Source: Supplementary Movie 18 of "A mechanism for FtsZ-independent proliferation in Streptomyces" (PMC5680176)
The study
Streptomyces are bacteria that grow from their tips as branching filaments (hyphae), forming a mycelium. In the wild type, FtsZ is needed to make the cross-walls that divide hyphae. The authors deleted ftsZ in Streptomyces venezuelae and used time-lapse microscopy to study growth and the response to cell damage.

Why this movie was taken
It is one of a set in which wild-type or mutant cells are exposed to lysozyme, an enzyme that attacks the cell wall. Here, mechanically made fragments of the ΔftsZ mutant (example 3) are in a CellASIC ONIX microfluidic chamber, in flowing TSB medium at about 32 °C, with lysozyme supplied continuously at rising concentration up to 10 µg/ml. Single panel, greyscale phase contrast, 100x objective, no fluorescent marker. One image every 5 min, 145 frames, so about 12 h if all are consecutive. No clock or scale bar is visible in the frames supplied; the times of lysozyme changes are not given. The paper does not name the fixed squares and lines.

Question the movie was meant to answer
What happens to the mutant cells over time under this lysozyme treatment, and how are any changes distributed across each mycelium?

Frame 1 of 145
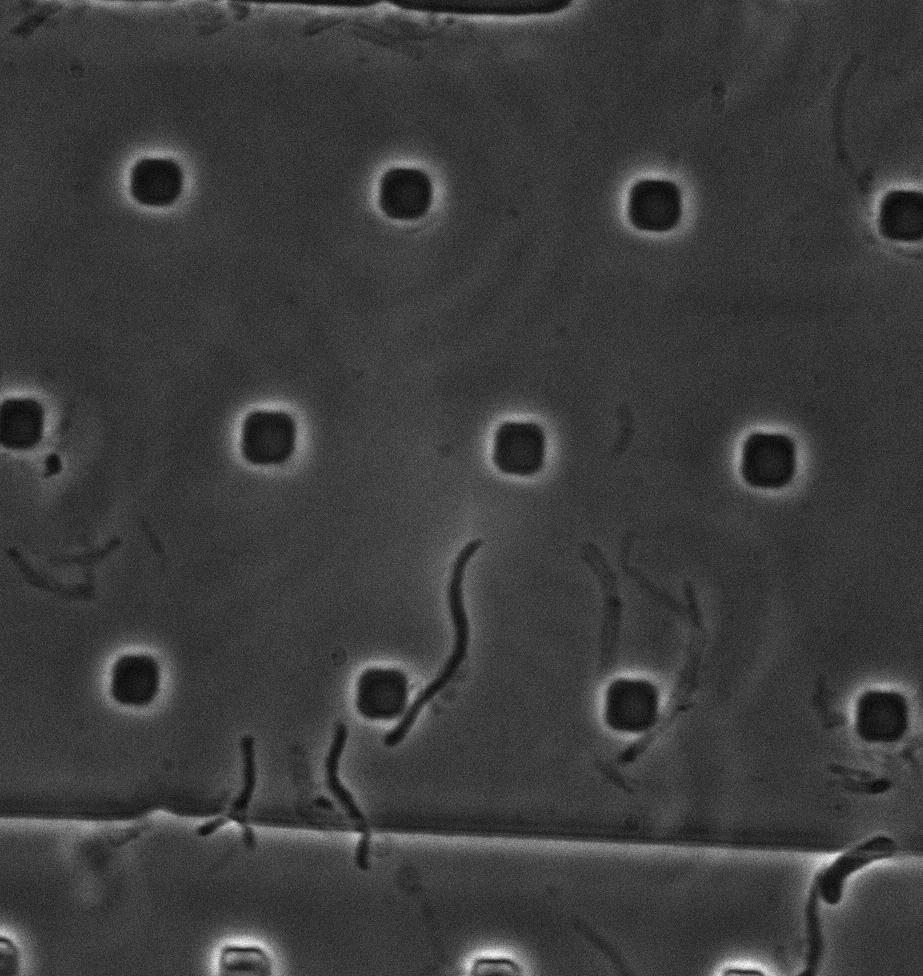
Each living ΔftsZ fragment is a piece of a hypha: a wall-bound tube of cytoplasm under turgor. In Streptomyces, DivIVA-organised complexes direct new peptidoglycan to the hyphal tips, and branches arise when new tips form along the side. Wild-type hyphae are also partitioned by FtsZ-dependent cross-walls, which can confine damage to one compartment. Without those walls, one rupture might empty the whole filament, unless the mutant has another way to seal itself. Lysozyme tests this by cutting the glycan strands that hold the wall against turgor.

At the start, a few fragments look intact. The long, sinuous, unbranched central filament and the shorter one beside it are evenly phase-dark, meaning they are full of dense cytoplasm, and neither bulges nor shows a pale gap. Another short fragment has side arms, probably branches, and a filament at the lower right joins or overlaps a much thicker piece. Pale filament outlines nearby are probably walls emptied during mechanical breakage, some retaining dark remnants, though defocus could contribute. Damage therefore appears to predate the observed treatment. Phase contrast cannot exclude thin internal membranes, and one frame cannot show whether the dark fragments are growing.

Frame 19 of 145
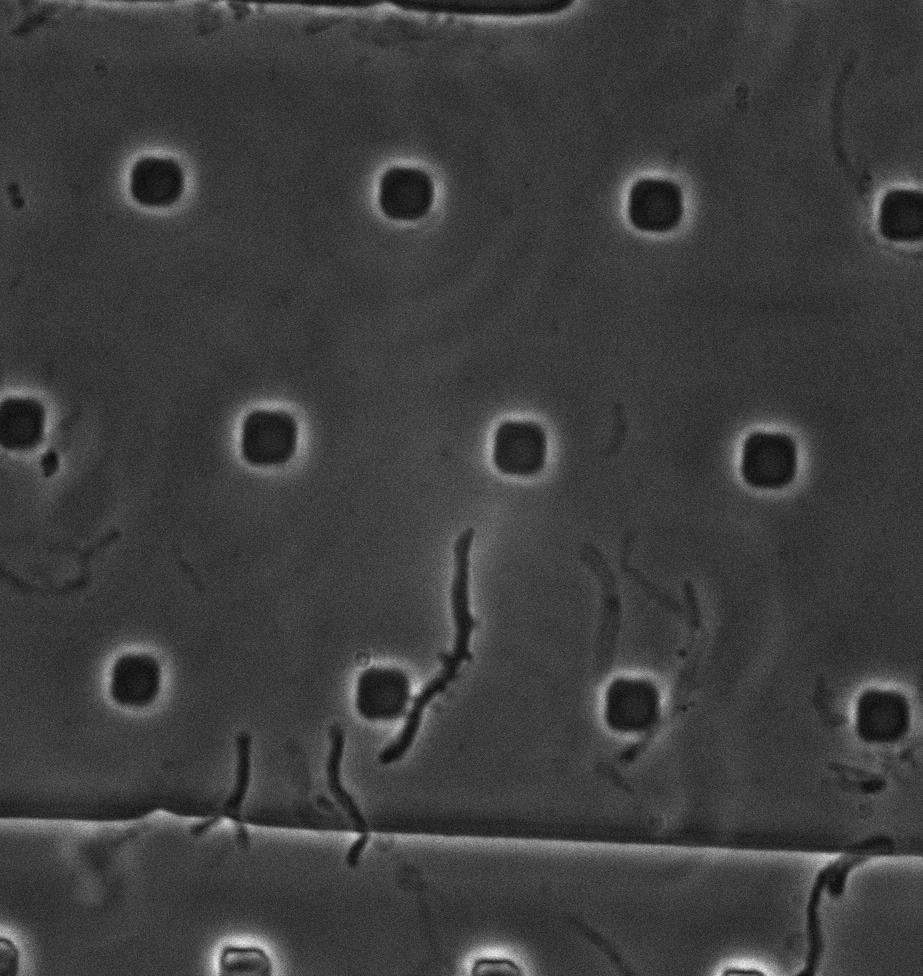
The central filament is alive and has begun setting up new growth sites along its flanks. It first lengthens slightly and straightens, with both ends shifting outward; from about frame 13 small bumps appear on its middle portion, and by frame 19 (about 90 min) several short, phase-dark projections stand out on both sides. They are probably nascent branches, where DivIVA gathers at the lateral membrane and directs new wall synthesis outward. Bulging through lysozyme-weakened wall is the alternative; branches should lengthen into tubes, whereas weak spots should round up or burst. The filament stays dark, so it shows no leakage.

The two neighbouring fragments make no clear new length or projections, so being phase-dark at the start did not guarantee active growth; they may be dormant or already injured. The thick piece at the lower right becomes thinner and less solid, consistent with losing contents, though movement or focus could contribute.

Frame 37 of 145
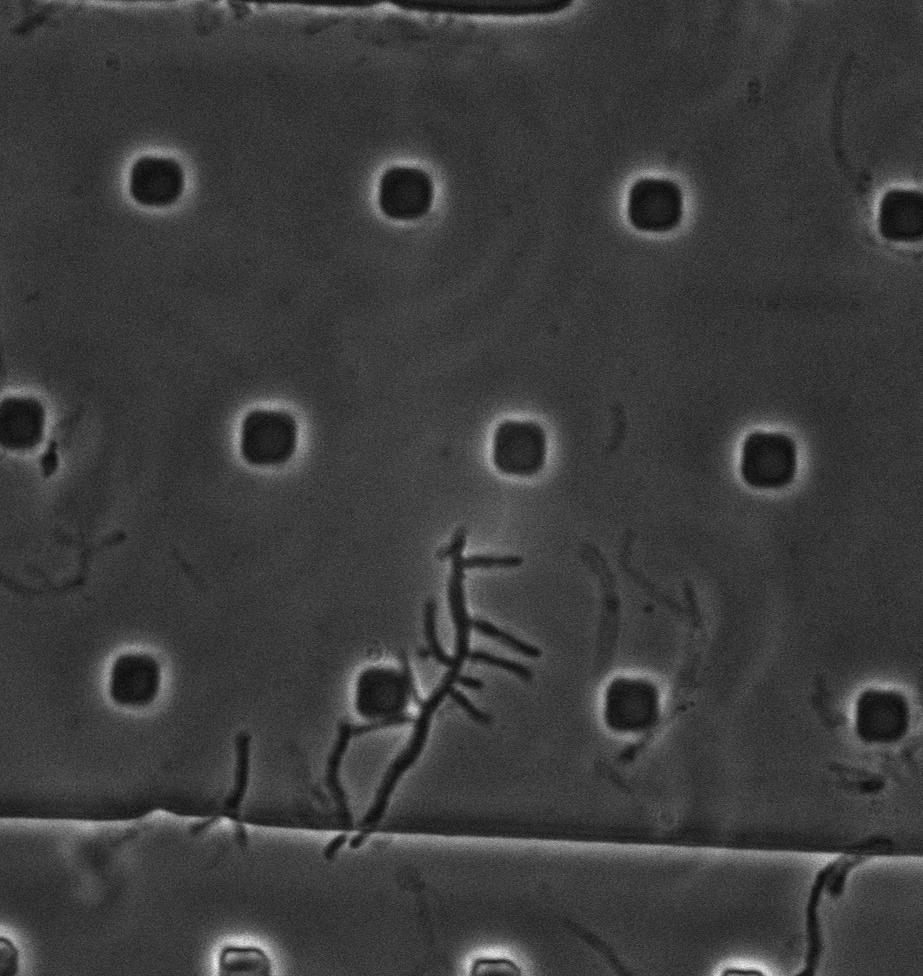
The central mycelium is growing vigorously by polarised tip extension, which settles the earlier question: the flank projections are branches. They lengthen steadily into straight, narrow, phase-dark tubes rather than rounding up, as expected if DivIVA keeps new wall synthesis at each apex. One short projection lags behind its neighbours, so the tips are not equally active.

The lower tip extends throughout, adding roughly a third of the filament's starting length, while the upper end barely advances; that end is perhaps a resealed break. A branch nevertheless appears beside it by about frame 25 and becomes one of the longer ones, so the cytoplasm there is healthy. Others emerge next to the pillar, one reaching the neighbouring filament. That neighbour shifts, probably pushed by the growing hypha, but makes no clear growth of its own; the other fragments also stay inert.

No part of the mycelium pales, swells or bursts, so lysozyme, if already active, is not yet outpacing wall synthesis.

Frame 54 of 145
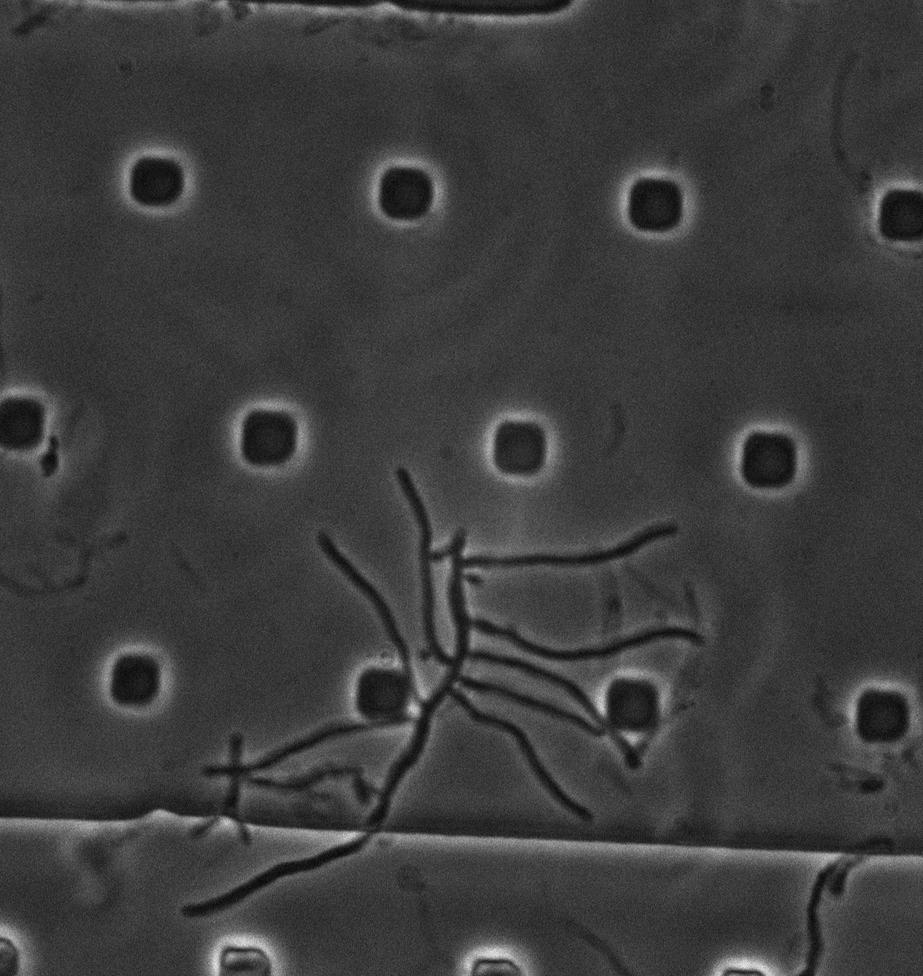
The mutant mycelium is still in sustained tip growth, and any lysozyme already present is not stopping it. The main lower tip and most branches lengthen at similar, fairly steady rates; the branch beside the upper end roughly quadruples in length. Spacing between branch bases along the parent filament barely changes, so new wall is added mainly at the apices, as expected for DivIVA-directed synthesis. The branch that lagged has since elongated strongly, so it was delayed rather than blocked. The upper end stays static and a few stubs remain short, although a small projection, perhaps a new branch, appears near that end by about frame 51. Filaments remain narrow and phase-dark, with no swelling or leakage.

The inert neighbour, pushed by a growing branch, swings round and by frame 48 is kinked and uneven. It has probably lost turgor, making death likelier than the dormancy suggested earlier; mechanical crumpling and lysozyme damage cannot be separated here.

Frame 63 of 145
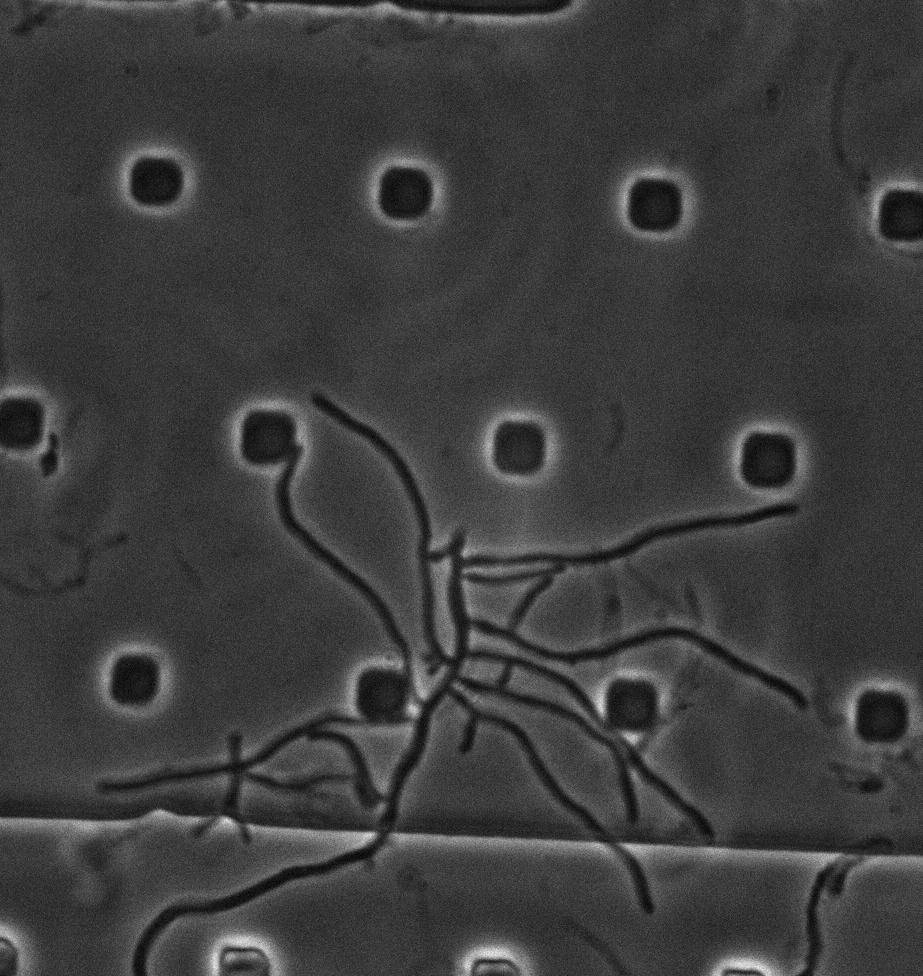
The mycelium now starts a second tier of branching while its existing tips keep extending. Most of the free first-order tips advance by similar amounts, and the main lower tip grows out of view. From about frame 55, side branches emerge well behind the apices of several of these hyphae and lengthen as narrow tubes. New DivIVA foci are known to split off from the foci at advancing tips and to seed later branches (PMC3297577), and probably do so here. The small projection near the static upper end is confirmed as a branch; it lengthens until it meets a new side branch.

Crowded tips keep extending when obstructed. One reaches a pillar and the hypha behind it bends; another thickens into view beside the parent filament, grows upward past the collapsed neighbour, then turns along the left-going hypha, which bows. A short link to the parent makes this probably a parent branch that was hidden behind the collapsed neighbour, not the neighbour reviving.

All growing parts remain phase-dark and tubular, with no visible swelling or lysis, so wall synthesis still keeps pace with any lysozyme present.

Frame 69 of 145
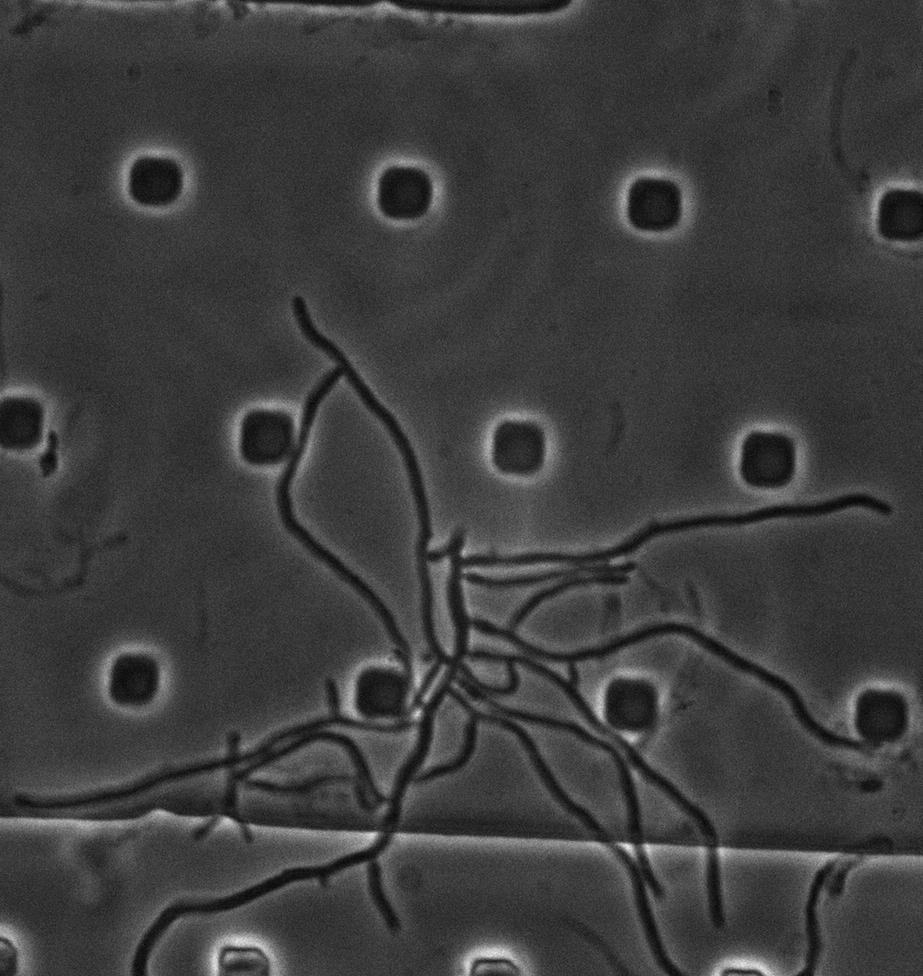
The mycelium is adding tips faster than crowding can stop them, so its total growth capacity is still rising. Free first-order tips advance by similar amounts, as before, while second-order branches lengthen from older wall behind them. New branches also appear: one from the main lower hypha grows into a clear tube, while others beside the left pillar and on the right-hand hyphae are still short. Each new apex is probably another DivIVA-organised site of wall synthesis, supplied by the older cytoplasm behind it.

The tip that had met a pillar slips past it and, by about frame 66, reaches the neighbouring hypha. That hypha then becomes kinked at the contact, probably because turgor-driven growth pushes it sideways; fusion cannot be judged here. Two side branches curve strongly, one back to the parent filament, with no bursting at these contacts.

All growing hyphae stay narrow and phase-dark. Lysozyme has still produced no visible wall failure, even in the older, non-apical regions.

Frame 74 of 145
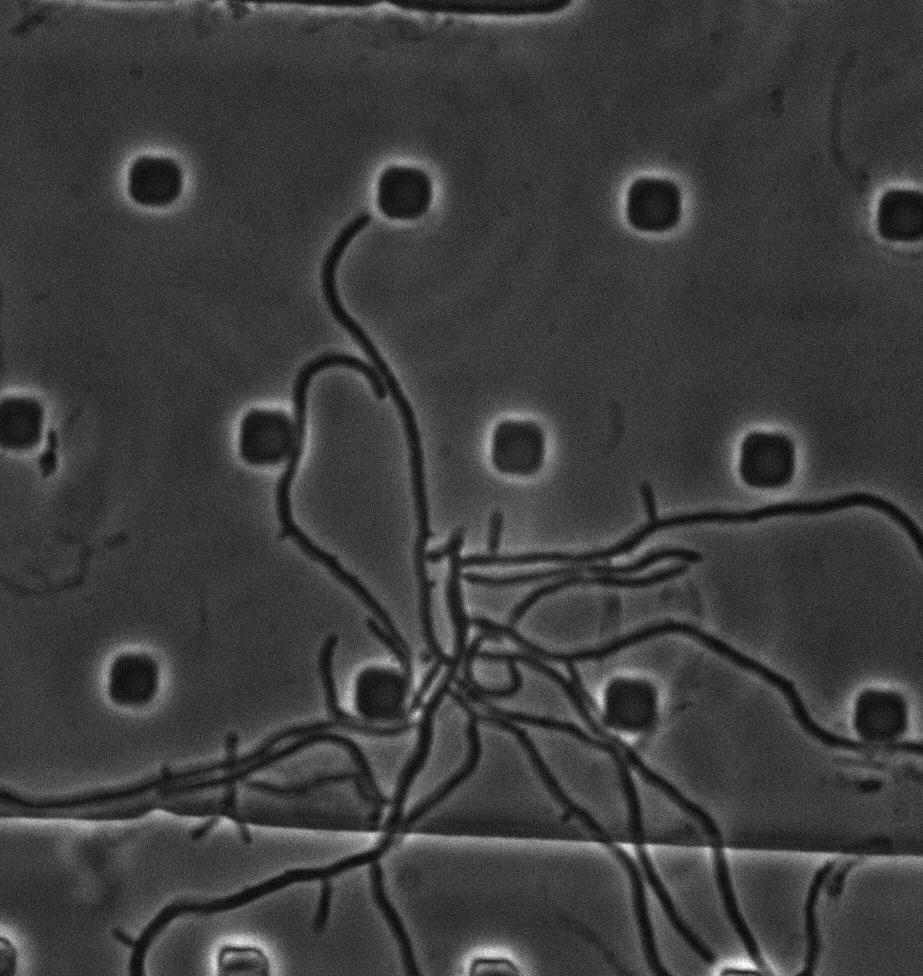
The mycelium keeps extending its older tips while starting more branches on mature wall, so growth is still spreading away from the apices. A branch emerges at the bend of the upper right-hand hypha and another beside that hypha's base, both lengthening from about frame 71; the branch by the left pillar and one on the main lower hypha also become clear tubes, with further stubs behind them. Several new sites lie on the outside of bends. DivIVA is known to favour concave membrane surfaces, so curvature may help choose these sites, though a handful of cases cannot prove it.

The tip that had pressed into its neighbour slides off and turns back along it, while the neighbour's kink relaxes, arguing against the fusion I had left open. The branch that curved back to the parent filament likewise continues alongside it. Apical wall synthesis therefore survives obstruction.

Old and new hyphae remain narrow and phase-dark, so there is still no visible lysozyme effect.

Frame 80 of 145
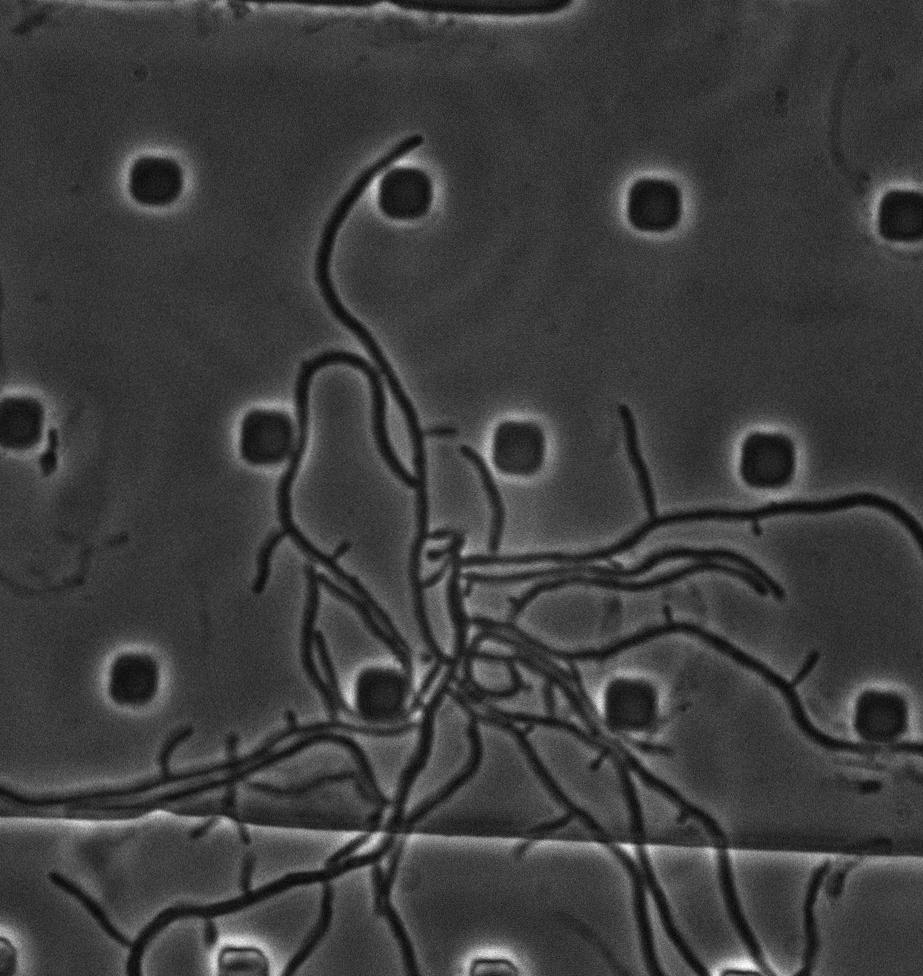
The mycelium is now gaining branches quickly on older wall while its leading tips keep extending. New side branches appear on the upward hypha, on both long right-hand hyphae, beside the left pillar and on the lower and left-going hyphae, and earlier stubs become long tubes. Several again arise on the outside of bends, including one at the left hypha's elbow that emerges by about frame 75 and elongates. Others sit on nearly straight stretches, so curvature cannot be the only cue.

In other Streptomyces work, overproducing AfsK, a kinase that phosphorylates DivIVA, breaks up the tip's growth complex and sets up many new branches (PMC13432765). If wall stress activated such a pathway here, lysozyme could contribute. Continued tip growth makes ordinary branching likelier. The upward tip meets a pillar, its hypha bows, and the tip slides past; the curled tip keeps advancing along its neighbour.

The hyphae remain phase-dark and tubular, with no visible swelling or emptying in old or new regions.

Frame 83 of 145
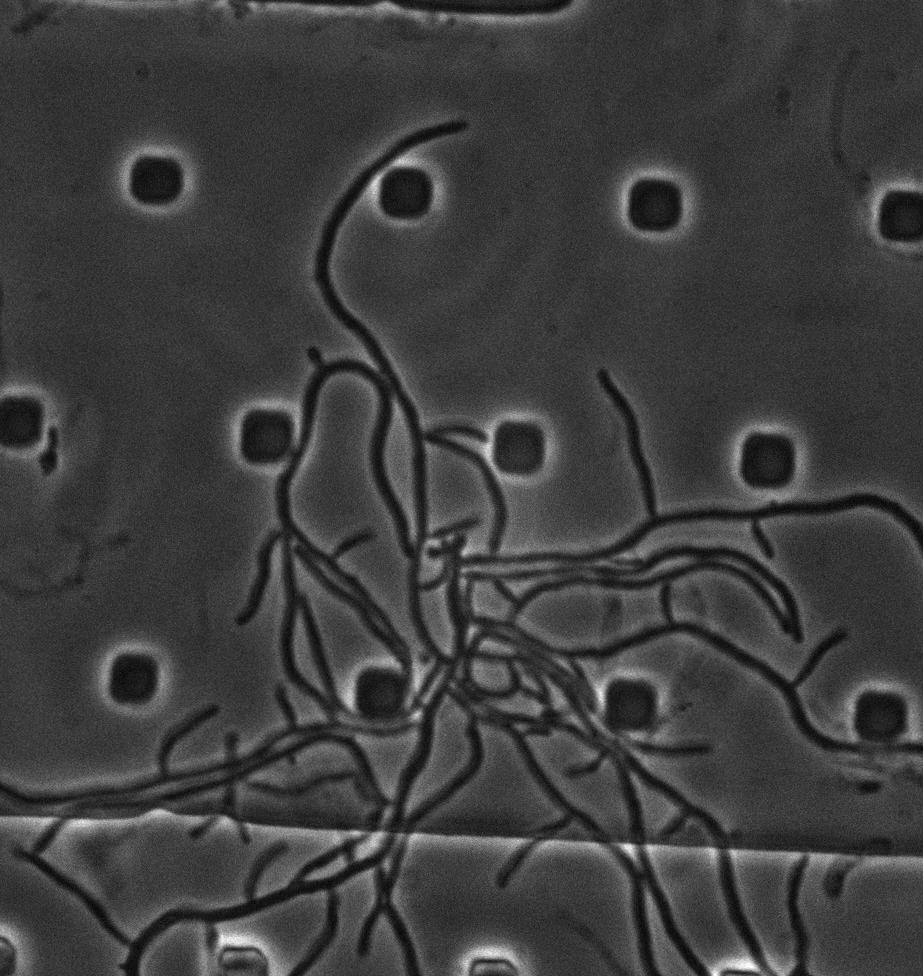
The mycelium's recently formed branches now extend at roughly the pace of its oldest free tips. The upward leading hypha curves past its pillar, while the branch rising from the upper right-hand hypha and the one near the far-right pillar lengthen by similar amounts over these 15 min. Adding tips has therefore not obviously starved existing ones. An uninterrupted cytoplasm could help supply them, although phase contrast cannot show how materials are shared.

A new branch emerges by frame 81 on the outside of the looped hypha's shoulder and elongates, another bend-associated site; another appears on a lower hypha. The looped hypha's tip keeps sliding down its neighbour. Other branches reach adjoining hyphae, including one bridging the gap between two right-hand hyphae and one meeting the upward hypha, but contact alone does not show fusion.

No visible hypha swells, pales or bursts. Wall synthesis and integrity still withstand whatever lysozyme is present, in both mature flanks and young tips.

